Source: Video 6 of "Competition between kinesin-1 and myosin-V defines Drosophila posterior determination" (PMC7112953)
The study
The authors ask how Staufen, an RNA-binding protein used as a proxy for oskar mRNA, is positioned in the oocyte, and how microtubules, actin and their motors contribute.

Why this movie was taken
It is an optogenetic test in a dissected oocyte (late stage 8 in these experiments, per the text) kept in halocarbon oil. The germline expresses LifeAct-SsrA, which labels the actin cortex, and Klp10A-GFP-SspB, a microtubule-depolymerising kinesin-13. Blue light (488 nm) makes the two bind, recruiting Klp10A to actin within the lit area. The single grey panel shows RFP-Staufen (561 nm excitation, confocal). White boxes mark the lit areas; three recruitments were done one after another, labelled 1, 2 and 3. Per the methods, each alternates stimulation (15 scans at 1 per second) with three images 2.12 s apart, repeated 30 times, about 637 s in all. The printed clock starts at 0:00:00.092 and ends at 0:10:37.620; it probably restarts for each recruitment, so gaps between them are unknown. Scale bar 10 µm.

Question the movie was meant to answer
Does the RFP-Staufen signal change, or not, in and around each lit area during local Klp10A recruitment?

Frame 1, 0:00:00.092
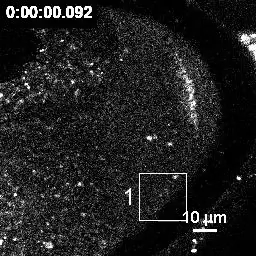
This is the posterior part of a Drosophila egg chamber: an oocyte, with nurse cells probably lying toward the granular, puncta-rich side. The outer limit of signal along the flanks is probably the oocyte's own cortex: in the study's Video 1, germline GFP fills the oocyte right up to a similar dark band, which is probably the unlabelled follicle cell layer. From other work, nurse cells make oskar mRNA, dynein carries it into the oocyte with Staufen, and kinesin-1 moves it along microtubules weakly biased toward the posterior. Kinesin-1 also removes it from the cortex, where actin and myosin V hold it (PMC13692671), so that Oskar protein is made only where germ plasm and the abdomen will be specified.

Staufen is already polarised: RFP-Staufen forms a crescent about 40 µm long at the posterior, roughly 10 µm inside the outer limit, so the rim between may be cortical ooplasm or obliquely cut tissue. A few bright particles, RNP clusters or aggregates, lie in the cytoplasm. The lateral cortex in area 1, roughly 20 µm from the crescent's near end, carries no comparable band, only one small spot and faint signal.

Recruiting Klp10A to actin there should strip nearby microtubules. If these keep Staufen off the lateral cortex, it should accumulate locally; if they are needed to deliver it, none should appear. Neither microtubules nor Klp10A is visible here, so this frame serves as the Staufen baseline.

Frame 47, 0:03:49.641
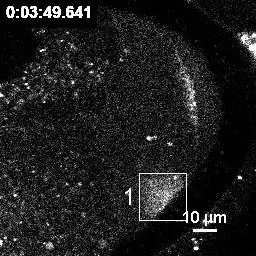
RFP-channel signal in area 1 has nearly tripled, and part of this gain hugs the oocyte's lateral cortex. It is detectable by about 40 s and strong by 2.5 min, then rises less. Along the outer edge the gain is about 1.6 times that 7–11 µm deeper, an uneven strip rather than a sharp line. This is what Staufen held by cortical actin and myosin V would give once kinesin-1 loses its tracks. Microtubules are not visible here, but in the study's Video 2 the same light protocol lowers microtubule label in the lit area.

The larger part of the gain fills the lit ooplasm and falls steeply at its borders, while the lit part of the dark follicle band stays dark. Whatever brightens is therefore confined to the labelled germline. Staufen retained on actin-rich ooplasm is one candidate; blue light turning germline GFP partly red, a change known for GFP-based sensors in other cells (PMC4575167), is another.

The posterior crescent keeps its place but dims by nearly a fifth, about as much as the nurse cells, so bleaching can explain it. The bright particles do not move in almost 4 min. Large Staufen granules of this kind can be aggregates of overexpressed protein in other work (PMC2585615), which would fit better than cargo in transit.

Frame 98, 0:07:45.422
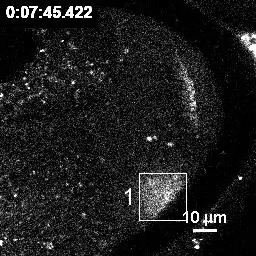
The oocyte keeps its cortical strip in area 1 while the lit region gains only a little more signal, approaching a plateau. Along the outer edge, which is probably the oocyte cortex, the gain stays about 1.5 times that deeper in the ooplasm, so some Staufen may be held there by actin. The strip is patchy and far weaker relative to the interior gain than the narrow cortical line in the study's Video 4, made with the same recruitment. Most of the gain remains diffuse, so either Staufen is retained through the actin-rich ooplasm or a light-induced red background adds to it.

The posterior crescent keeps its extent but is now just under 30% dimmer than at the start, against a little over 20% in the nurse cells. Bleaching probably explains most of this, and a small Staufen loss cannot be excluded. Unlit ooplasm dims no more than the nurse cells do, so no Staufen depletion matching the gain is detected in this plane. The bright particles 12–14 µm away hold their positions, so they look trapped, tethered or aggregated rather than transported, and they give no sign of flow toward area 1.

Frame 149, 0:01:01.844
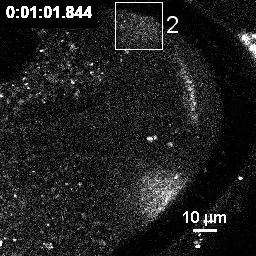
The second recruitment, on the opposite lateral side and within about 10 µm of the crescent's other end, begins like the first: within a minute, area 2 shows a diffuse rise. This rise extends to the oocyte's outer edge nearly evenly, without the edge-weighted strip that area 1 showed early on.

Area 1, no longer lit, keeps most of its signal, so the signal is not present only while blue light is on. Its cytoplasmic borders soften and a haze extends beyond the old box, whereas the strip along the lateral cortex stays bright. Part of the signal is therefore probably mobile, spreading slowly through the ooplasm, and part is held near the cortex. Staufen freed from microtubules could do both, since oskar RNPs are estimated to diffuse only about 1 µm per minute (PMC13692671); so could a light-altered protein partly bound to actin.

The posterior crescent and the bright particles stay put. The crescent entered this recruitment about 30% dimmer than it began, somewhat more than the nurse cells' loss, so mostly bleaching is likely but a minor loss of anchored Staufen remains open.

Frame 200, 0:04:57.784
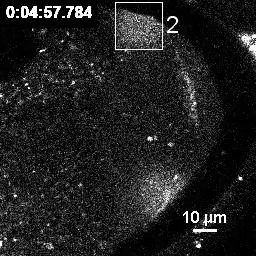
Sustained Klp10A recruitment still does not draw Staufen into a resolvable band on the second lateral cortex. RFP-channel signal in area 2 climbs fastest over the first 3 min and continues more slowly to 5 min, as in area 1. It stays nearly even from the oocyte's outer edge into the ooplasm, the edge gaining only about 15% more. Cortical capture by myosin V alone should concentrate it along a line, so retention throughout the ooplasm or a light-induced background must supply most of it, possibly hiding a small cortical gain.

In unlit area 1, the cytoplasmic part dims and blends further into its surroundings, while the strip at the lateral cortex persists better. This fits slow dispersal in the ooplasm and retention near the cortex, which makes cortically held Staufen a serious candidate for the strip, although a bound light-altered product cannot be excluded.

The posterior crescent loses only a few percent and does not extend toward area 2, although its end is close by, so anchored Staufen appears stable now that bleaching has slowed. The bright oocyte particles stay put, and so do most of the small puncta in the probable nurse cells.

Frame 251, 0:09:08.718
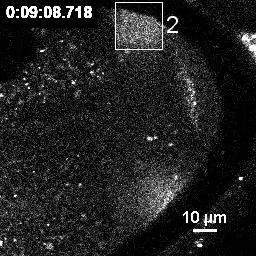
Nine minutes of Klp10A recruitment leave the second site without a Staufen band: the RFP-channel signal in area 2 edges up only slightly, still spread almost evenly from the lateral cortex into the ooplasm. A plateau like area 1's fits either a light-induced product nearing saturation or a balance between retention and escape; a small cortical gain could be hidden.

In unlit area 1, the cytoplasmic glow spreads and thins a little further while the strip along the lateral cortex persists, so the strip now stands out more: its excess is about 1.8 times the deeper one. This gradual divergence suggests slow mixing in the ooplasm and holding near cortical actin, with Staufen or a bound light-altered protein as candidates.

The posterior crescent keeps its place and length and has faded only about 4% in this recruitment, like the nurse cells, so this second site does not visibly draw on anchored Staufen. The bright oocyte particles have not moved. Most puncta in the probable nurse cells have not moved either, so immobility is not special to the oocyte's particles, and tethering, aggregation or a quiet cytoplasm could each explain it.

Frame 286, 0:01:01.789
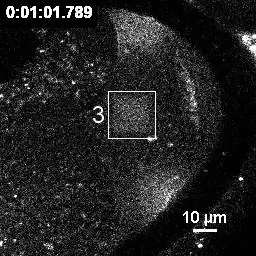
The third recruitment separates the red-signal rise from the cortex: area 3 lies in the middle of the ooplasm, yet RFP-channel signal there climbs from background within 40 s and further by 1 min. Cortical capture by myosin V cannot explain this, so it strengthens the case that the diffuse part of each rise has another source, such as a light-induced background. It is not a Klp10A-free control: oocytes contain a cytoplasmic actin mesh (PMC2034408), and in the study's Video 1 blue light draws Klp10A onto filaments throughout the ooplasm as well as the cortex. Staufen retained on that mesh therefore remains possible. The glow is weaker toward the box edges, as expected if some product exchanges slowly with unlit ooplasm.

Area 2, now unlit, blurs deeper into the oocyte and toward the posterior but stops sharply along a slanted line on the puncta-rich side. That line is probably the oocyte–nurse cell boundary, which would confine the mobile species to the oocyte. No bright strip stands out along area 2's cortex as it does in area 1.

The posterior crescent keeps its place, and the bright particles beside area 3 have not moved, so Staufen shows no redistribution toward this site so far.

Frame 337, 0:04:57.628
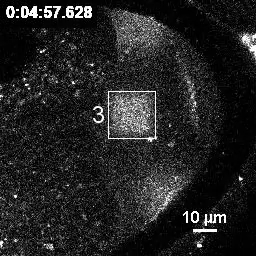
RFP-channel signal in the mid-ooplasm goes on rising, fastest up to about 3 min, then more slowly as in areas 1 and 2. Staufen forms no brightening clusters or obvious filaments there. Ooplasm around the box grows slightly brighter instead of depleting, and the oocyte's total signal in this plane has risen by more than 40% since the second recruitment began. Moving Staufen sideways within the plane cannot do that, so a light-induced gain is the more likely main source, though supply from other depths is not excluded.

After nearly 5 min of production, only a faint haze lies beyond the box. A freely diffusing protein should have spread much farther, so the product is probably bound or very slow, as oskar RNPs are. One guess is light-altered GFP on Klp10A held by LifeAct, which a Klp10A-free control could test; the absence of obvious filaments does not favour it.

The bright particle at area 3's corner stays put. If nearby microtubules are lost, which is not visible here, its anchorage does not obviously depend on them. The posterior crescent keeps its place but fades by a further tenth or so, more than the nurse cells. Area 2 thins by roughly a tenth, while area 1's cortical strip persists.

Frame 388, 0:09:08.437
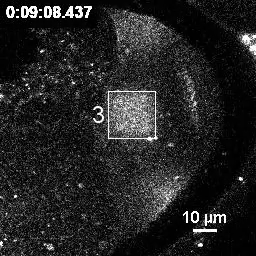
The oocyte's Staufen pattern holds its layout through 9 min of mid-ooplasm recruitment. RFP-channel signal in area 3 gains only a little and nears a plateau, and its dim margins partly fill in, without clusters or obvious filaments. The product seems to leak slowly: a weak haze surrounds the box and reaches several micrometres, clearest toward the nurse cells and area 1 and weaker toward the posterior. "Bound or very slow" therefore still fits, with slow exchange likelier than complete immobility.

Area 2 continues to thin and spread within the oocyte, while the strip at area 1's lateral cortex persists at about twice the excess found deeper in. Since mid-ooplasm also brightens, a rise inside a lit box cannot by itself report cortical capture. Area 1's strip is the best candidate for it, because it lies at the oocyte's own edge, appeared while the site was lit and has outlasted the glow beside it.

The posterior crescent and the particle at area 3's corner keep their positions. The crescent has faded by about 15% during this recruitment, roughly twice the nurse cells' loss, so slow Staufen loss or uneven bleaching are both possible. Whether microtubules were actually lost in area 3 is not visible.

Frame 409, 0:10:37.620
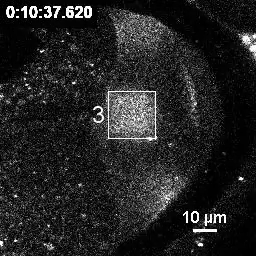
The oocyte's Staufen layout does not visibly change in the last 90 s: area 3's RFP-channel signal stays on its plateau, and no clusters form. A weak haze beyond the box extends toward the nurse cells and seems to end along a faint line continuing area 2's slanted edge, consistent with slow leakage confined by the oocyte's anterior boundary.

Across the three recruitments, RFP-channel signal rises in every lit area, at both lateral sites and mid-ooplasm, and outlasts the light at the first two. A strip weighted toward the cortex forms only in area 1. The posterior crescent and the bright particle at area 3's corner hold their places throughout, but the crescent ends a little over 40% dimmer than it began, against about 20% for the nurse cells. Some anchored Staufen may therefore have been lost, although unequal bleaching could do the same.

Light-induced red signal remains my leading explanation for the diffuse, box-filling part, because the oocyte's total signal in this plane climbs by about half over the last two recruitments while its unlit ooplasm does not deplete. Cortically held Staufen remains the leading explanation for area 1's strip. The same illumination without Klp10A, or without RFP-Staufen, would separate the two.

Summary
In the oocyte, kinesin-1 carries oskar mRNA and Staufen along microtubules and removes them from the cortex, where actin and myosin V hold them; this comes from other work (PMC13692671). RFP-Staufen starts already polarised, as a posterior crescent plus a few bright cytoplasmic particles. Recruiting Klp10A at the first lateral site raises RFP-channel signal by about 40 s, strongly by 2.5 min, then toward a plateau by 7:45. The second lateral site and the mid-ooplasm repeat this course, about 70% of the gain arriving within 3 min. Each rise is mainly diffuse, without clusters or obvious filaments. In area 1 an uneven strip along the oocyte's edge gains about 1.5 times as much as the deeper ooplasm; area 2 is nearly even.

The signal outlasts the light at both lateral sites. It spreads slowly through the ooplasm, while area 1's strip persists. The crescent stays in place but ends a little over 40% dimmer, against about 20% for the nurse cells: bleaching, with some Staufen loss possible. The bright particles stay put.

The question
RFP-channel signal rises clearly in all three lit areas: area 1 (0:00 versus 7:45), area 2 (to 9:08) and area 3 (4:57, 10:37). Around them it gains only a weak, slowly spreading haze. That Staufen itself accumulates is only partly answered. Area 1's strip lies at the oocyte's own cortex and fits Staufen held by actin, as in the sharper cortical line of the study's Video 4. The box-filling part, present even in mid-ooplasm, raises the oocyte's in-plane total by about half over the last two recruitments without depleting unlit ooplasm, so I moderately favour light-induced red signal there. Against it, microtubule label in Video 2 falls in the lit area under the same light, with no red rise, though a weak one could be hidden. Microtubules, Klp10A and an unrecruited lit control are not shown.

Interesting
1. Area 2's spreading signal stops along a slanted line facing the puncta-rich side (third recruitment, 4:57 and 10:37). This is probably the oocyte–nurse cell boundary confining a mobile product. I am fairly sure of the edge, less of its identity. A membrane marker, with photoactivation on either side, would test it.

2. Bright oocyte particles hold position across three recordings, roughly 32 min of imaging, and most probable nurse-cell puncta do too within each recording. They may be tethered RNPs, or aggregates of overexpressed Staufen, as reported for large GFP-Staufen granules (PMC2585615). I am sure of the immobility, unsure of the cause. oskar labelling would test their identity; bleaching recovery, and tracking after actin or microtubule drugs, would test exchange and tethering.

3. Area 1's cortical strip forms during illumination and outlasts its dispersing cytoplasmic glow, whereas area 2 leaves no equally distinct strip. This could mean cortical Staufen capture differing between sites, or a light-altered protein bound to actin. My confidence in the difference is high, in its cause moderate. Repeating without Klp10A, without RFP-Staufen, or with myosin V inhibited would separate these.

